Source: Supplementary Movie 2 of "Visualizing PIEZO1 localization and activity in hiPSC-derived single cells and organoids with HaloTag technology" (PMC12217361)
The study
The authors use CRISPR to fuse a HaloTag to both copies of the endogenous PIEZO1 gene (a mechanically activated ion channel) in human induced pluripotent stem cells (WTC-11 line), differentiate the cells into several cell types and organoids, and image the channel with fluorescent HaloTag ligands.

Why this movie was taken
It is part of the basic description of the tagged line in differentiated cells; companion movies show an endothelial cell and a neural stem cell. Here a live, untreated PIEZO1-HaloTag keratinocyte is labelled with JF646 HaloTag ligand (shown in grey), which marks tagged PIEZO1 and is not calcium-sensitive. Single panel, TIRF microscopy, which mainly lights the part of the cell close to the glass; 37 °C, fibronectin-coated dish. Acquired at 10 frames per second for 2 min; the file has 360 frames, so it probably does not show every acquired frame. Printed clock 00:00 to 02:00 min. Scale bar 10 µm.

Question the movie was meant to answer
How is the PIEZO1 label distributed in a keratinocyte, and does it change in position over two minutes?

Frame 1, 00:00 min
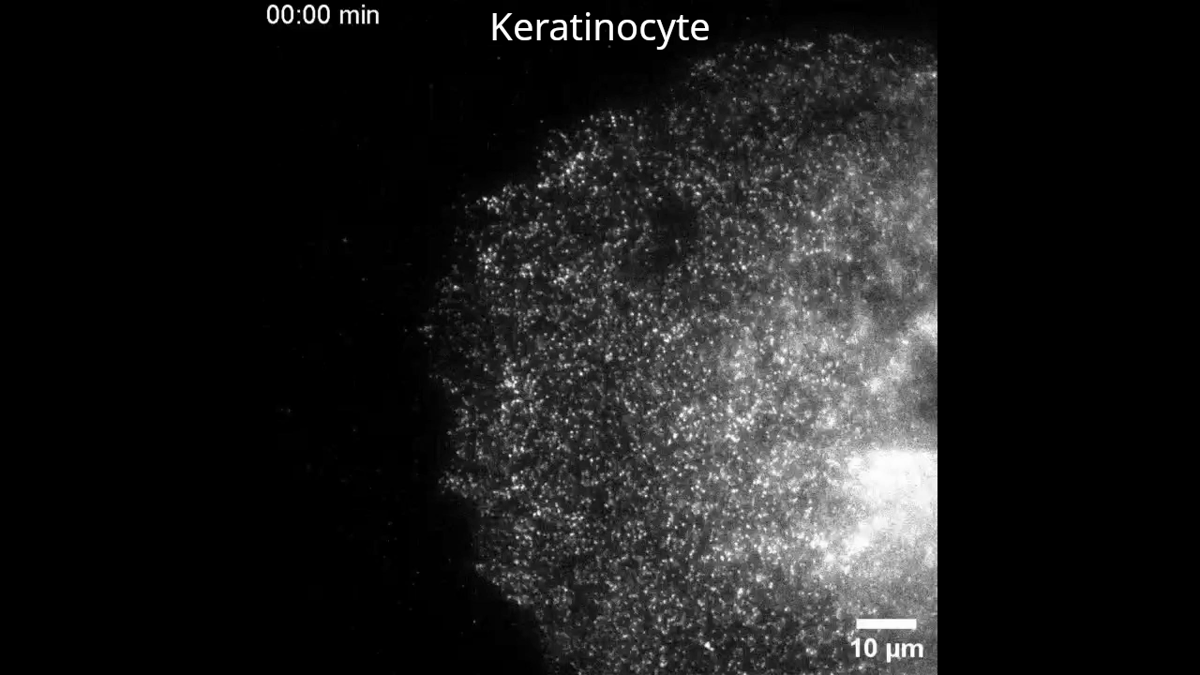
The keratinocyte holds PIEZO1 in its basal membrane as thousands of separate puncta, spread across the broad, flat region where it adheres to fibronectin. Few spots lie on the bare glass, so most of these puncta belong to the cell. PIEZO1 is a trimer of curved, blade-like subunits that bends the membrane around it; membrane tension is thought to flatten and open it, letting in calcium and other cations. In mouse keratinocytes, PIEZO1 was enriched at the rear of single migrating cells, and its enrichment along parts of a wound edge induced local retraction that slowed closure (PMC8577841). Where the channel sits, and whether it moves, therefore matters for migration.

Here the channel is expressed from its own gene, and the JF646 ligand reports location, not opening. Each punctum could be a single trimer or several below the resolution limit. Puncta reach the scalloped cell margin, with some denser patches just behind it but no continuous rim. A sparser patch inside the margin may be membrane lifted off the glass or a true local depletion.

Toward the thicker cell body, a diffuse glow swamps individual puncta. It is probably intracellular PIEZO1 in the secretory or endosomal pathway, or autofluorescence, reached by stray excitation beyond the TIRF layer. The cell is untreated, so the next two minutes test baseline mobility; one frame cannot show it.

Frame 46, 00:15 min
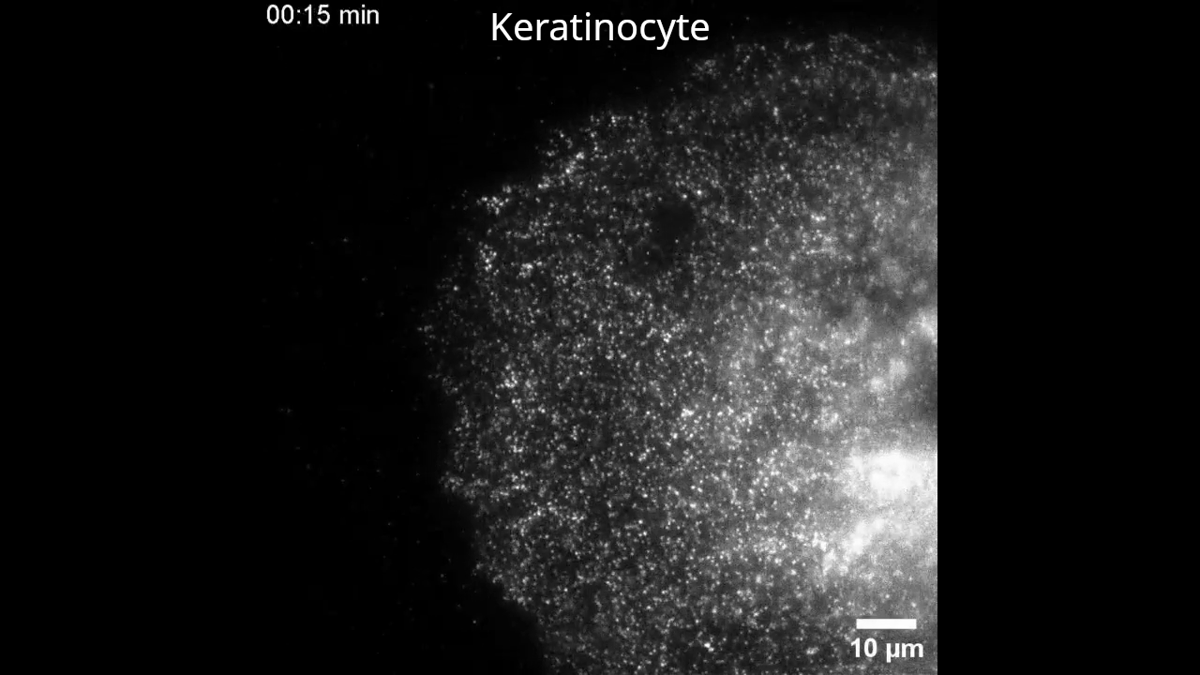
The keratinocyte keeps its overall PIEZO1 layout while many individual channels shuffle within it. The margin has not visibly advanced or retracted, and the denser patches behind it remain. Across the sheet, however, only about a fifth of puncta still occupy their starting spots after 15 s, compared with about two-fifths inside the margin patches. Most spots on the bare glass hold position, so stage drift does not explain this.

Some puncta jitter in place, including an especially bright one in the thin sheet, while others wander between their neighbours. PIEZO1 in this cell therefore behaves as a mixture of mobile and nearly immobile puncta, as reported for tagged endogenous PIEZO1 in mouse fibroblasts and endothelial cells (PMC12820997). In neural progenitors, mobile puncta diffused at 0.067 µm²/s (PMC6685976), enough to wander about 2 µm in this time if unhindered. Many puncta can be followed for seconds here, but crowding makes identities uncertain over longer times, and bleaching, blinking or vesicles entering and leaving the TIRF layer also contribute to turnover.

The sparse patch inside the margin persists, which fits lifted membrane or local exclusion. The perinuclear glow dims slightly, probably photobleaching rather than channel loss.

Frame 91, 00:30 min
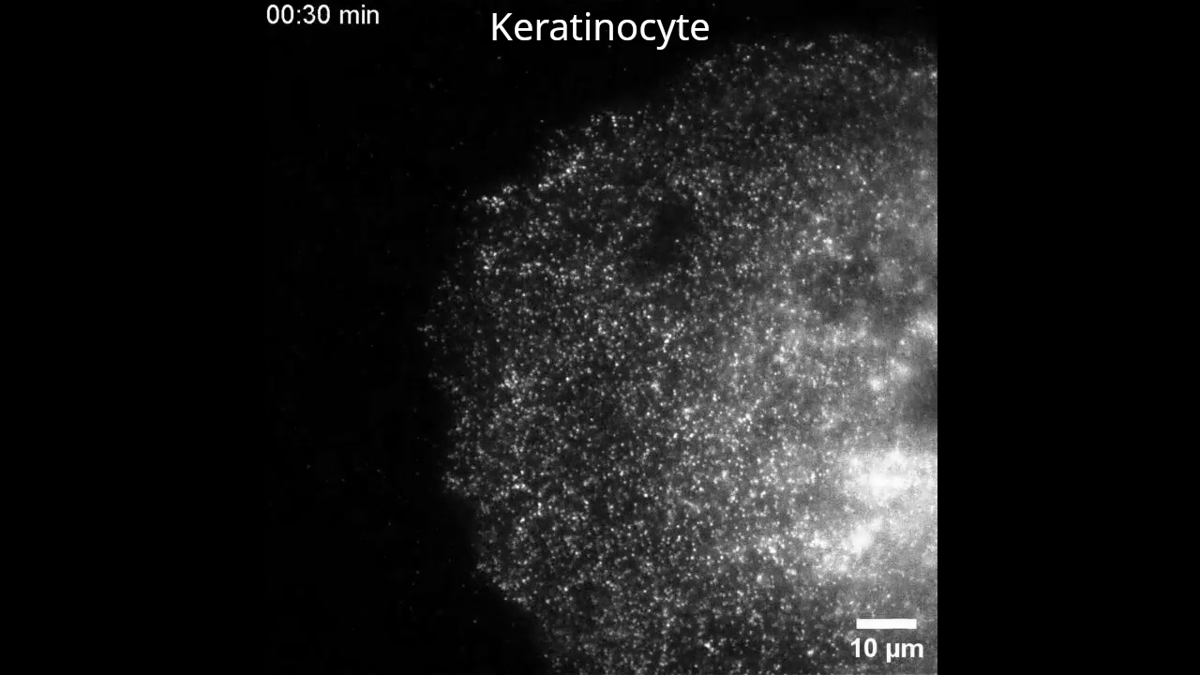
The keratinocyte holds its PIEZO1 distribution nearly steady by 30 s, even as individual puncta keep rearranging. Denser patches behind the margin and the bright punctum in the thin sheet persist. About a third of the patch puncta still occupy their starting spots, compared with about a sixth across the sheet. This is what local diffusion within a stable membrane domain would produce, with some channels held in place, perhaps by adhesions or cytoskeleton. No inward or outward flow of puncta is evident, and the cell edge has not visibly moved.

The sparse patch keeps both its position and its depth. Puncta shift around its rim, but channels are not filling it on this timescale.

Near the cell body, an elongated bright structure becomes more compact, probably an intracellular compartment remodelling or moving in depth. Several spots on the bare glass have faded, so photobleaching likely contributes to the dimming of cellular puncta; fewer bright spots need not mean channel internalization.

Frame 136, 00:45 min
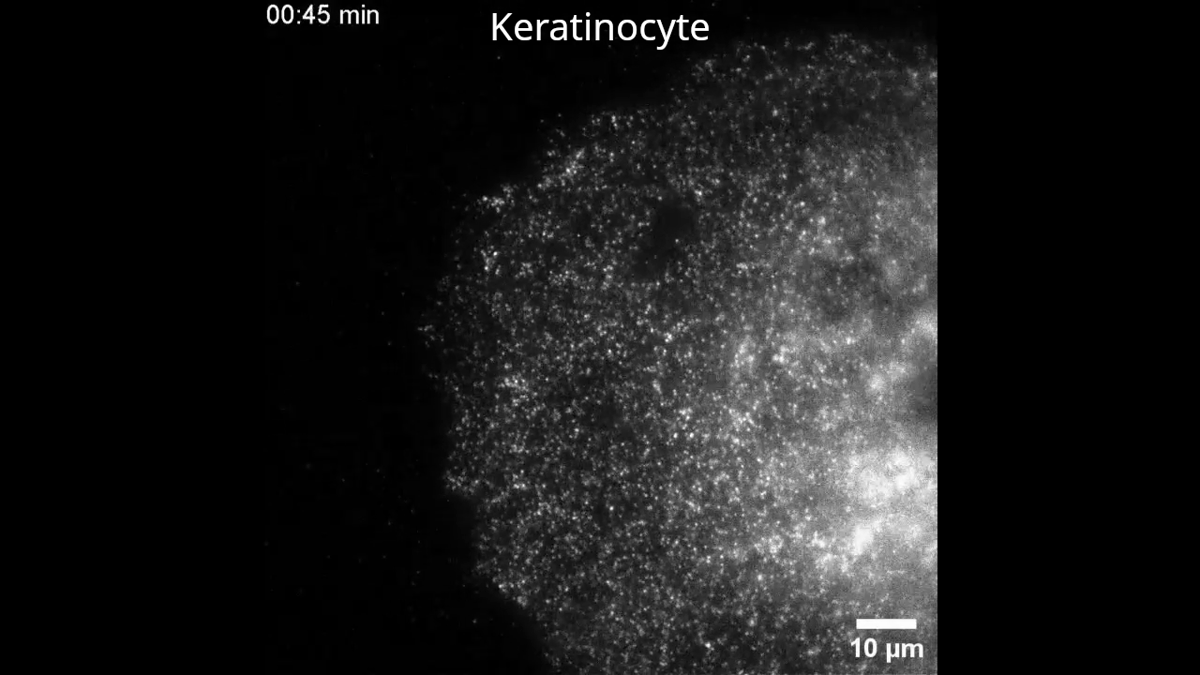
The keratinocyte keeps its PIEZO1 layout through 45 s, while its labelled signal fades gradually across both the adherent sheet and the cell-body glow. Such a broad, directionless decline is best explained by JF646 photobleaching, perhaps with slight focus change; selective internalization should not dim both together.

Denser patches behind the stationary margin remain. Channels diffusing freely at the 0.067 µm²/s reported in neural progenitors would spread about 3.5 µm by now, enough to blur these micrometre-scale patches. Instead, more than a quarter of the patch puncta still occupy their starting spots, compared with about an eighth across the sheet. Retention of individual channels therefore helps the patches survive, perhaps through adhesions, cytoskeleton or membrane shape, although continual recapture may add to it.

The sparse patch keeps the same depth, so it is not slowly filling. Membrane lifted off the glass or a lasting barrier to entry fits. Toward the cell body, a small feathery patch of label emerges over several seconds, close to where a similar one faded soon after the start. It is probably an intracellular compartment or membrane fold that nears the glass repeatedly.

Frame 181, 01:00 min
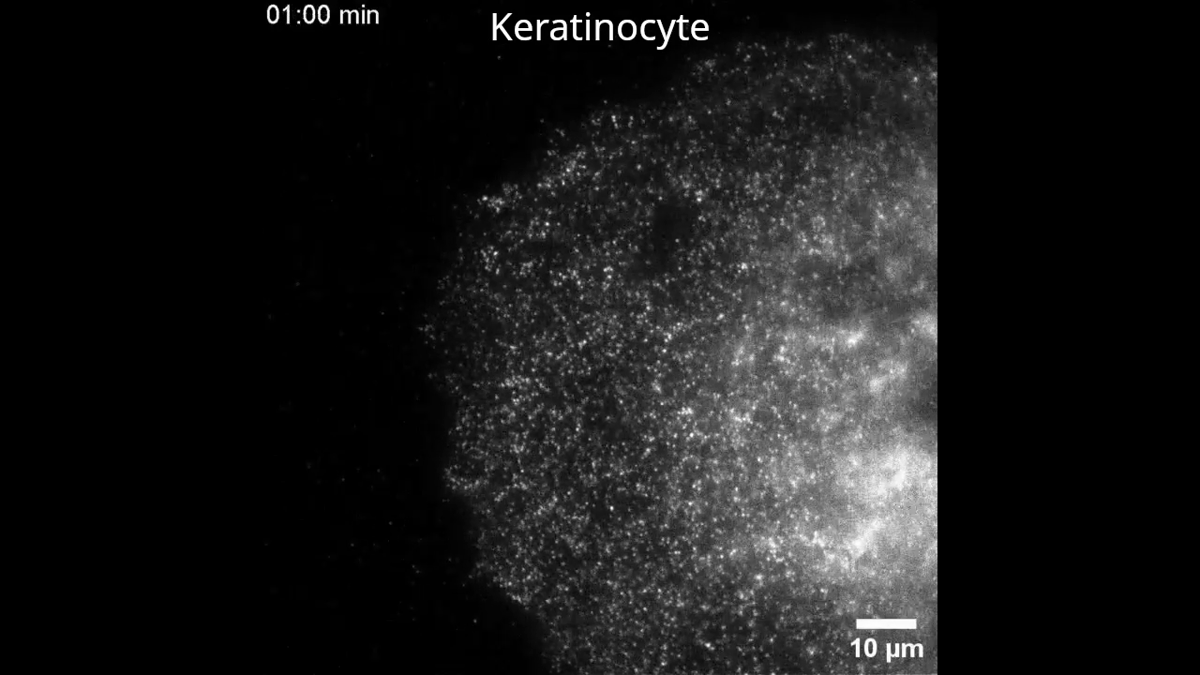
The keratinocyte's internal PIEZO1-bearing compartments probably keep moving over this interval, while its adherent membrane holds the same layout. Near the cell body, a small spot of label brightens over the second half of the interval, the nearby feathery patch fades, and the compact bright structure stretches into an oblique streak. Bleaching can only dim label, so the local brightening needs material to gather or approach the glass. Vesicle or tubule movement would do this within seconds, as would a shifting membrane fold. Cell-body autofluorescence also remains possible.

The feathery patch lasts only tens of seconds before fading, faster than the surrounding bleaching, so it more likely moved away from the glass or dispersed than bleached.

In the thin sheet, puncta still rearrange, yet the margin stays put and the dense patches behind it survive a full minute, with about a quarter of their puncta still in their starting spots. This strengthens the case for confinement. The sparse patch changes shape slightly but does not fill, which still fits lifted membrane or local exclusion.

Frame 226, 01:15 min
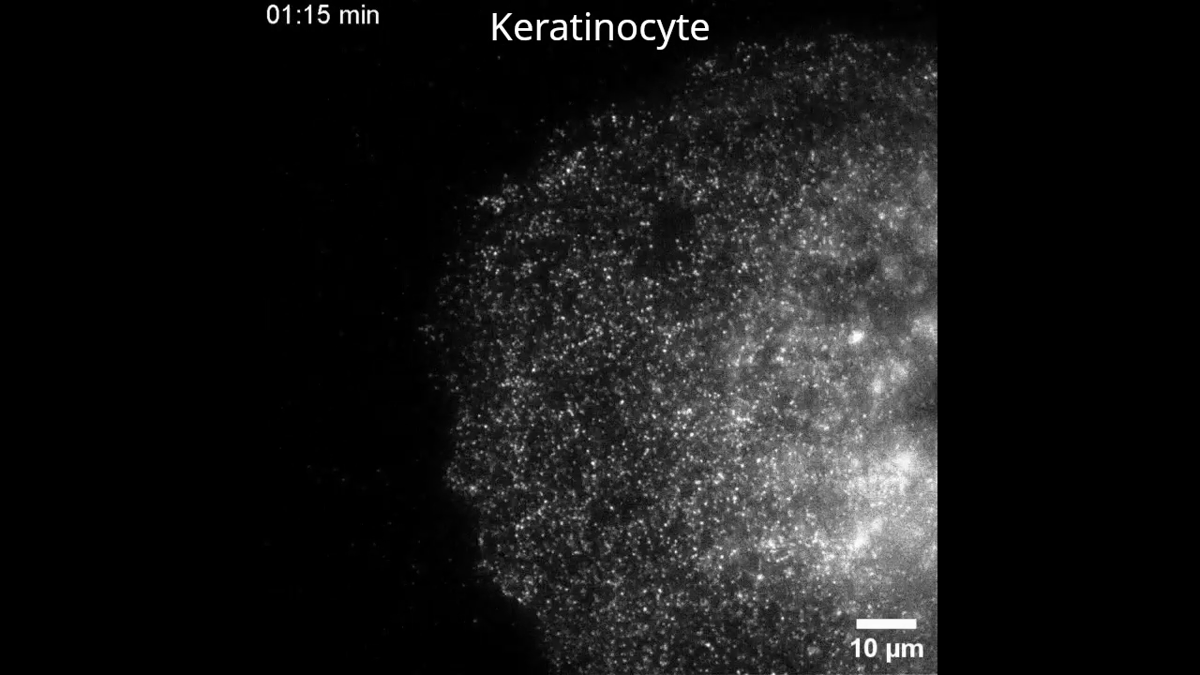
One of the keratinocyte's internal, probably PIEZO1-bearing compartments condenses near the cell body while the adherent membrane holds its layout. The spot that was brightening at 01:00 gains label until about 01:05. By about 01:10 its diffuse tail has gone and its centre has shifted by roughly 1 µm, leaving a compact body that dims slightly by 01:15. Because the surrounding glow is fading, probably from bleaching, the early gain means label gathered there or came closer to the glass; the later change looks like condensation rather than further gain. Endosomes clustering or fusing, or a tubule drawing together, could do this; a membrane fold or an autofluorescent organelle settling lower remains possible. The neighbouring oblique streak keeps its place and only dims, so this is not a shift of the whole cell body.

In the thin sheet, puncta still rearrange without net flow, and the dense patches behind the stationary margin persist. The sparse patch keeps its depth throughout, so channels are not filling it.

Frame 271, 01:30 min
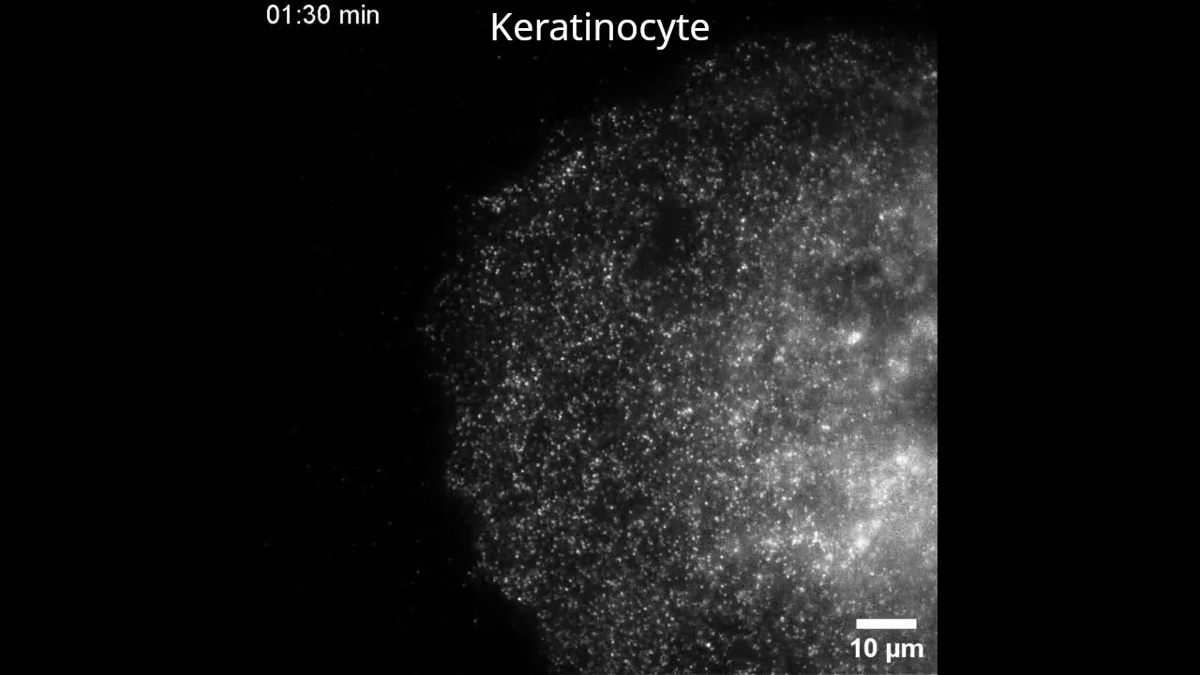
The keratinocyte holds its PIEZO1 arrangement through 01:30, and its internal compartments have quietened. The compact structure near the cell body stays in place and dims slightly, so its earlier brightening has stopped. A clustered endosome that has become tethered would behave this way, as would a stationary membrane fold. The oblique streak beside the cell body keeps its place but begins to separate into a round spot and a fainter arm, perhaps as part of a tubule draws together or moves away from the glass.

The sparse patch stays open, with a lobe extending away from the margin. Its label stays at less than half that of the membrane around it. One punctum at its rim has hardly moved, so at least that part of the membrane remains close to the glass. A persistent barrier to entry or a steadily lifted centre would both fit.

Across the sheet, puncta keep rearranging without net flow behind a stationary margin. Sheet and cell-body glow both continue to fade, the glow at least as much as the sheet, as expected from bleaching; nothing here points to internalization.

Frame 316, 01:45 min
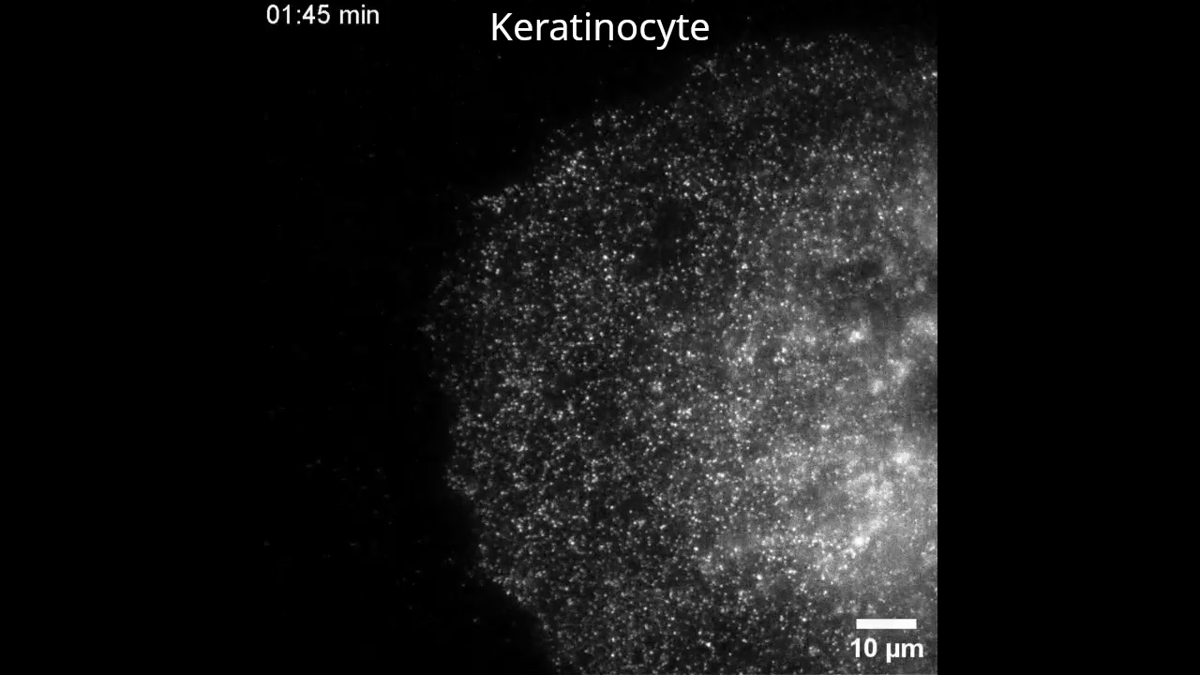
The keratinocyte keeps its channel layout while one internal compartment, probably carrying PIEZO1, changes shape without travelling. The oblique streak by the cell body is now a round spot with a separate, fainter arm; the spot stays in place and the arm remains visible. A tethered endosome or tubule that has partly drawn together would look like this, but so would a tilted membrane fold changing height. Nothing here shows fusion or delivery to the surface. The feathery patch seen around 00:45 also brightens again in the same place, so whatever carries it probably nears the glass repeatedly.

Puncta in the thin sheet stand out more crisply after about 01:40, and another compact structure by the cell body sharpens at the same time, so a small focus change is likely. The sparse patch stays open, with no lasting change in depth. The margin and its dense patches persist while puncta rearrange, so local mobility still produces no net redistribution.

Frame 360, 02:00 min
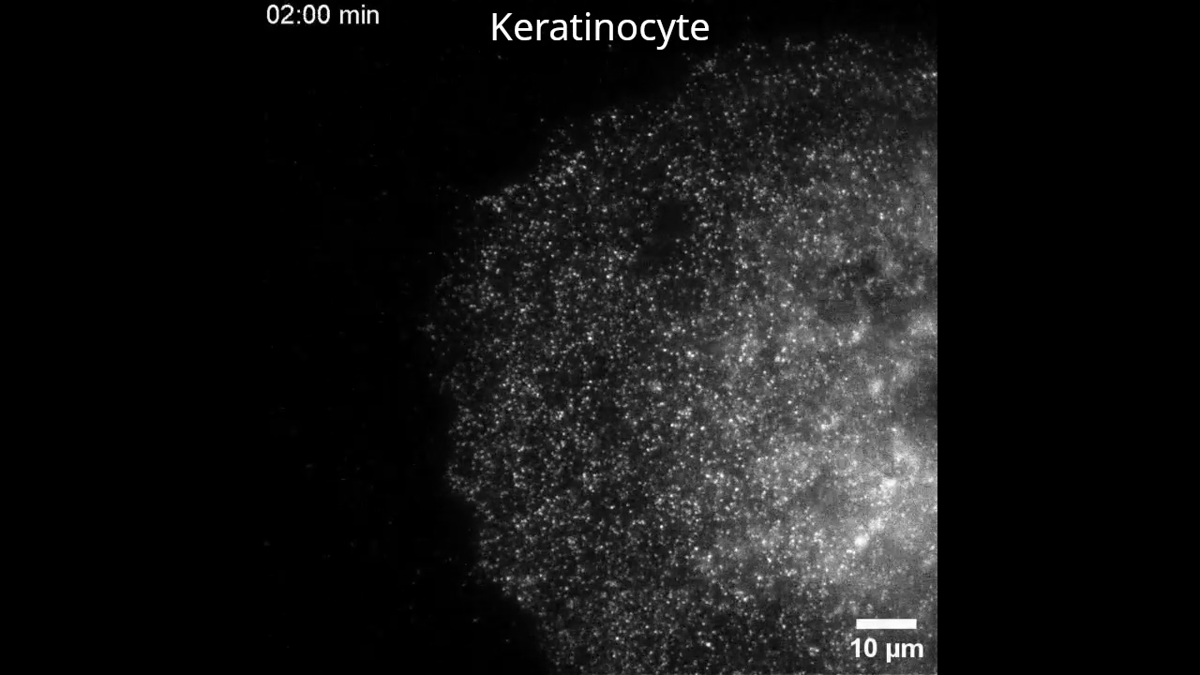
The keratinocyte ends the two minutes with its PIEZO1 layout intact: puncta keep rearranging, but the margin and the denser patches behind it stay put. About one in six puncta in those patches still occupies its starting spot, compared with about one in eleven across the sheet. Local mobility, with confinement in places, accounts for this better than directed transport. The sparse patch stays open, as expected if membrane is lifted there or channels are excluded.

Near the cell body, the compact structure that condensed earlier shrinks and dims but remains a distinct spot at 02:00, with small puncta around it. A probable endosomal cluster may be losing members or rising slightly from the glass, and bleaching contributes. The feathery patch fades again. Other compact structures keep their positions, so the whole cell body has not shifted.

General dimming still fits bleaching. The movie therefore shows a stable distribution at rest, maintained by a mixture of wandering and nearly immobile puncta; it cannot say which channels are open.

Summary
PIEZO1 is a trimeric channel that opens under membrane tension and admits calcium and other cations. Its location should therefore influence where a cell can respond to force. This resting keratinocyte carries PIEZO1 as thousands of discrete puncta across its adherent basal membrane, with denser patches behind the margin and a sparse patch further in. Between 00:00 and 02:00 the visible margin neither advances nor retracts noticeably, and this broad layout persists while the fine pattern of puncta keeps changing. Some puncta wander and others stay nearly fixed; the fixed ones are commoner in the margin patches. Local diffusion with confinement probably explains both mobility and stability, though bleaching, blinking and vesicle traffic also contribute to turnover.

Near the cell body, a probable intracellular compartment brightens until about 01:05, is compact by about 01:10, then shrinks and dims but is still present at 02:00. A neighbouring oblique streak separates into a round spot and a fainter arm between about 01:20 and 01:30. A feathery patch comes and goes in one place. The sparse patch stays open throughout. Overall signal falls, most obviously in the cell-body glow, probably through JF646 bleaching.

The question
PIEZO1 label is punctate and widespread over the keratinocyte's basal surface, reaching the margin without forming a continuous rim; a diffuse glow near the cell body obscures puncta there. Its broad distribution does not change over two minutes: the margin-associated patches and sparse patch are recognisable at 00:00, 00:30, 01:00, 01:30 and 02:00. Individual positions do change, with no evident net flow. Across the sheet, about one fifth of puncta remain in their starting spots after 15 s and about one tenth after a minute; in the margin patches the shares are about one third and one quarter. Bleaching and blinking also remove spots, so these are lower limits on how many channels stay. The movie therefore answers clearly for cell-scale distribution near the glass and shows mixed mobility, but crowding makes precise diffusion rates unreliable. It does not show the upper surface, the part of the cell beyond the field or channel activity.

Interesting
1. PIEZO1-dense patches behind the margin hold individual puncta longer than the rest of the sheet. About 41% of puncta followed there for 10 s stay within roughly 0.1 µm, compared with 22% elsewhere. In mouse fibroblasts, low-mobility PIEZO1 gathered in structures resembling focal adhesions (PMC12820997), and PIEZO1 also enriches in nanoscale membrane invaginations (PMC9719557). I am confident of the difference, but not of its cause. Sparse labelling with single-particle tracking, paxillin and actin imaging, and a membrane marker would distinguish these.

2. The sparse patch stays open for two minutes, with less than half the label of its surroundings, although channels around it move. The membrane there may be lifted, or a barrier may exclude channels. A nearly immobile punctum at its rim shows that at least the rim lies close to the glass. I am confident that it does not fill, but not why. Interference reflection with a membrane dye would test this.

3. A compact structure near the cell body condenses within about half a minute and then slowly shrinks, while a feathery patch nearby appears at the start, again around 00:45 and again around 01:47. These could be endosomes clustering and moving in depth, or membrane folds. I am fairly sure of the changes, but unsure that the signal is PIEZO1. Untagged cells given ligand would test background, a cell-impermeant HaloTag ligand would separate surface from internal protein, and Rab5, Rab11 or LAMP1 markers would identify the compartment.

